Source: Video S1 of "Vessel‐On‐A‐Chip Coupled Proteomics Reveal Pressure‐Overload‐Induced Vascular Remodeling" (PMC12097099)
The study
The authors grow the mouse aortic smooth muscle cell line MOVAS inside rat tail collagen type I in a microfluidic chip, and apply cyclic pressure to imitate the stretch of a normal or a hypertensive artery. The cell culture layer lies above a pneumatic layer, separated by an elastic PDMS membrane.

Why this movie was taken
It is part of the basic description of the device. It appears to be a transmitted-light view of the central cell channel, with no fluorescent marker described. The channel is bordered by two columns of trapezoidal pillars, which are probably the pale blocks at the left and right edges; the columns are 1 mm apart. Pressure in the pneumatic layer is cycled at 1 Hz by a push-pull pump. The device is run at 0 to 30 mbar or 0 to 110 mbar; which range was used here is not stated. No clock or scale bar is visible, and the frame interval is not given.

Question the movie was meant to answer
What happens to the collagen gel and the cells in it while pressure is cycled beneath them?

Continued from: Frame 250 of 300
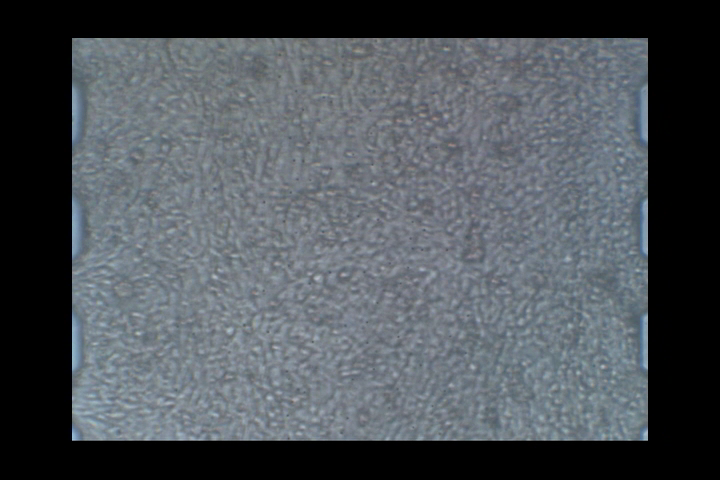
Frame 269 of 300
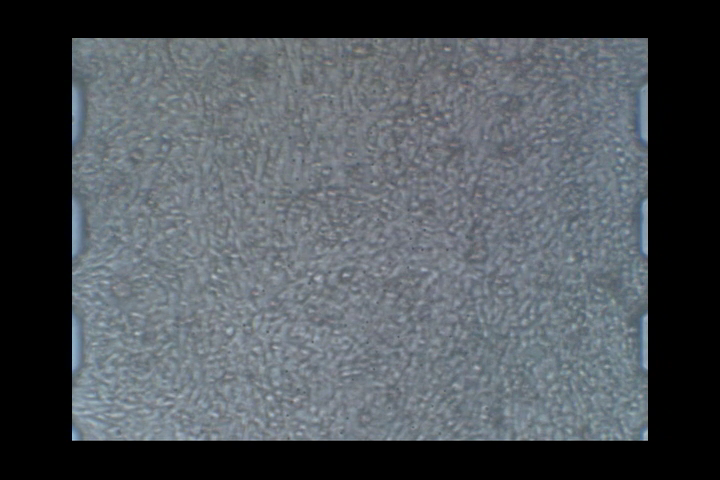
The gel and its smooth muscle cells finish the ninth recoil, rest, and enter a tenth stretch, probably as pressure rises again beneath the membrane. Right-side cells slip inward by their last 3 µm, while left-side cells make most of their return only now, about 7 µm. Both sides pause, then move outward in two successive images, to roughly 4–5 µm and then 8 µm, about a third to half a cell length. The onset comes roughly 30 frames after the last.

The full return on the left again favours delayed unloading over permanent strain, and its renewed outward motion starts together with the right.

The compact structure's upper part darkens during the rest. Cells near the lower right pillars become streaks with the first outward shift, and the structure's base softens further as stretch increases, so the layer probably lifts or tilts as it widens. Neighbours and pillars keep their arrangement without visible tears, consistent with intact attachment.

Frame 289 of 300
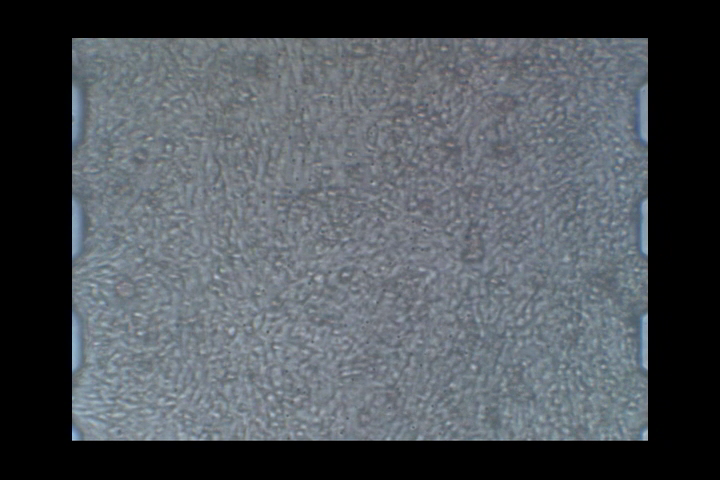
The gel and its smooth muscle cells pass the peak of the tenth stretch, recoil and rest, probably as pressure beneath the membrane is released. Right-side cells drift inward by about 1 µm while the left holds its peak, then both sides slip back. The right is then nearly home while the left still keeps almost half its displacement, and the left finishes in the following image. The pillars stay fixed. The left-side lag is thus short enough to end within this rest, which favours delayed unloading over permanent strain. At the very end both sides edge outward again, by 2–3 µm on the left and about 1 µm on the right, so the next stretch is probably starting.

The compact structure's squared base sharpens with the return and its upper part darkens later, so depth again probably settles after most sideways motion stops.

From first release to tenth, the cycle averages about 28 frames, so 1 Hz would imply about 28 frames per second. Neighbours stay together without visible tears after ten pulses, though longer-term fatigue or cell signalling cannot be judged here.

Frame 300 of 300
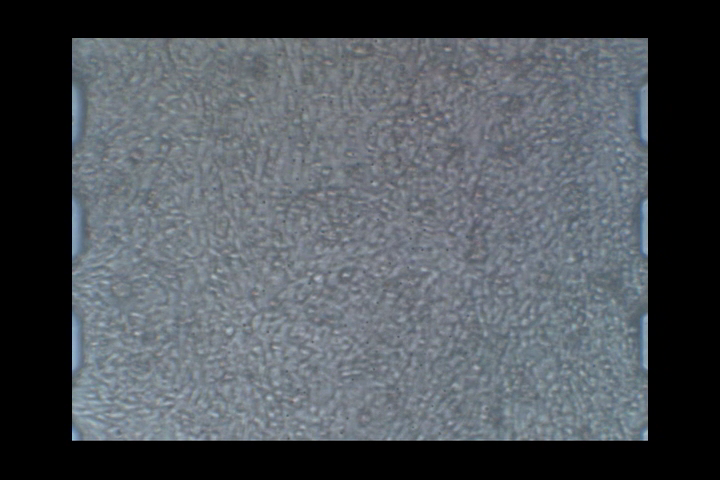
The gel and its smooth muscle cells continue into an eleventh stretch and are near its peak as the movie ends, probably because pressure has risen again beneath the membrane. Right-side cells move outward by about 6 µm and then by a smaller further 2 µm, about a third to half a cell length in total. Left-side cells, including the dark body, move outward alongside them by a similar amount while central cells and pillars stay put. Landmarks on opposite sides stand about 3% further apart than at rest, close to earlier peaks, so the gel shows no obvious stiffening or slackening.

The compact structure's squared base dissolves by the end, so the layer has probably moved through focus again. Neighbours keep their arrangement without visible tears. Overall, the movie supports repeatable, largely elastic deformation of gel and attached cells together. The last frame is under load, but cells in earlier rests at matching points of the cycle returned to the same places within a fraction of a micrometre, so little residual strain built up. Cellular mechanosensing is not visible at this contrast.

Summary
MOVAS smooth muscle cells grip collagen, so when pressure bends the PDMS membrane, gel and cells should deform together. The layer starts near rest (frame 1) and is stretched eleven times, with outward motion first visible at frames 12, 37, 67, 92, 122, 147, 177, 207, 232, 262 and 287. The period is about 28 frames, or one second only if the pump ran at the stated 1 Hz. In each stretch, cells on both sides of the midline move outward almost equally, by about 9 µm at peak if the pillar faces are 1 mm apart, while pillars and midline cells hardly move; contrast changes suggest vertical movement. Landmarks on opposite sides separate by about 3% at frames 74 and 300. Strain is uneven: about 2% at the midline, 3–4% partway out, and compressive nearer the pillars. Recoil first shows on the right, at frames 22 to 272, and the left follows about a tenth of a cycle later.

A new image appears only about every five frames. Overlaying all cycles shows a smooth pulse that rises over about 40% of the cycle, has a rounded peak and falls rather faster, so the loading is not on–off.

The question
The movie answers this largely. Gel and cells deform together and recover repeatedly. Rests at matching points of the cycle (frames 35 and 230) agree to within about 0.2 µm, and matching peaks (frames 50 and 300) to within about 0.4 µm, so little residual strain or change in compliance builds up. No tear or loss of neighbours appears over eleven pulses, so cells are probably carried passively by attached, largely elastic collagen.

Pressure, collagen fibres, adhesions and membrane height are not visible. The roughly 3% strain is only in-plane, and which pressure range caused it is unknown. Viability, contraction and mechanosensing cannot be judged.

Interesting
1. The left half recoils after the right in all ten releases (for example frames 52–57 and 192–197), and midline cells are briefly carried 1–2 µm toward the left. Both halves refresh in the same image, so confidence in the lag is high. The left is not late in loading, which argues against simple viscoelastic drag; uneven membrane bending or gel anchorage is a guess. In the paper's second movie, small round bodies without a visible cell layer return on both sides together, so the lag is not inherent to the device or camera, but that may be a different chip or pressure. Beads in the same gel, with and without cells, would test it.

2. Cells align in local patches and fan toward the lower left pillar gaps already in frame 1. Neighbouring patches could thus be stretched along or across their long axes. In another cell type, cyclic stretch oriented cells along the stretch on collagen gels but across it on thinly coated sheets [PMC3933569], so the gel may decide the response. The alignment is clear; its cause, perhaps traction against anchored gel, is a guess. Collagen and actin imaging before and after hours of cycling, with and without myosin inhibition, would test it.

3. Cells facing the right pillars barely move, while neighbours in the gaps move several micrometres, and cells near the lower right pillars switch from dots to streaks as stretch begins (frames 35–45 and 232–240). Edge cells probably feel more shear and tilt, and those partway out more stretch. Confidence is high for the pinning, moderate for the depth change. Fast volumetric imaging would test it, and mapping nuclear YAP against local strain would show whether it matters to cells.

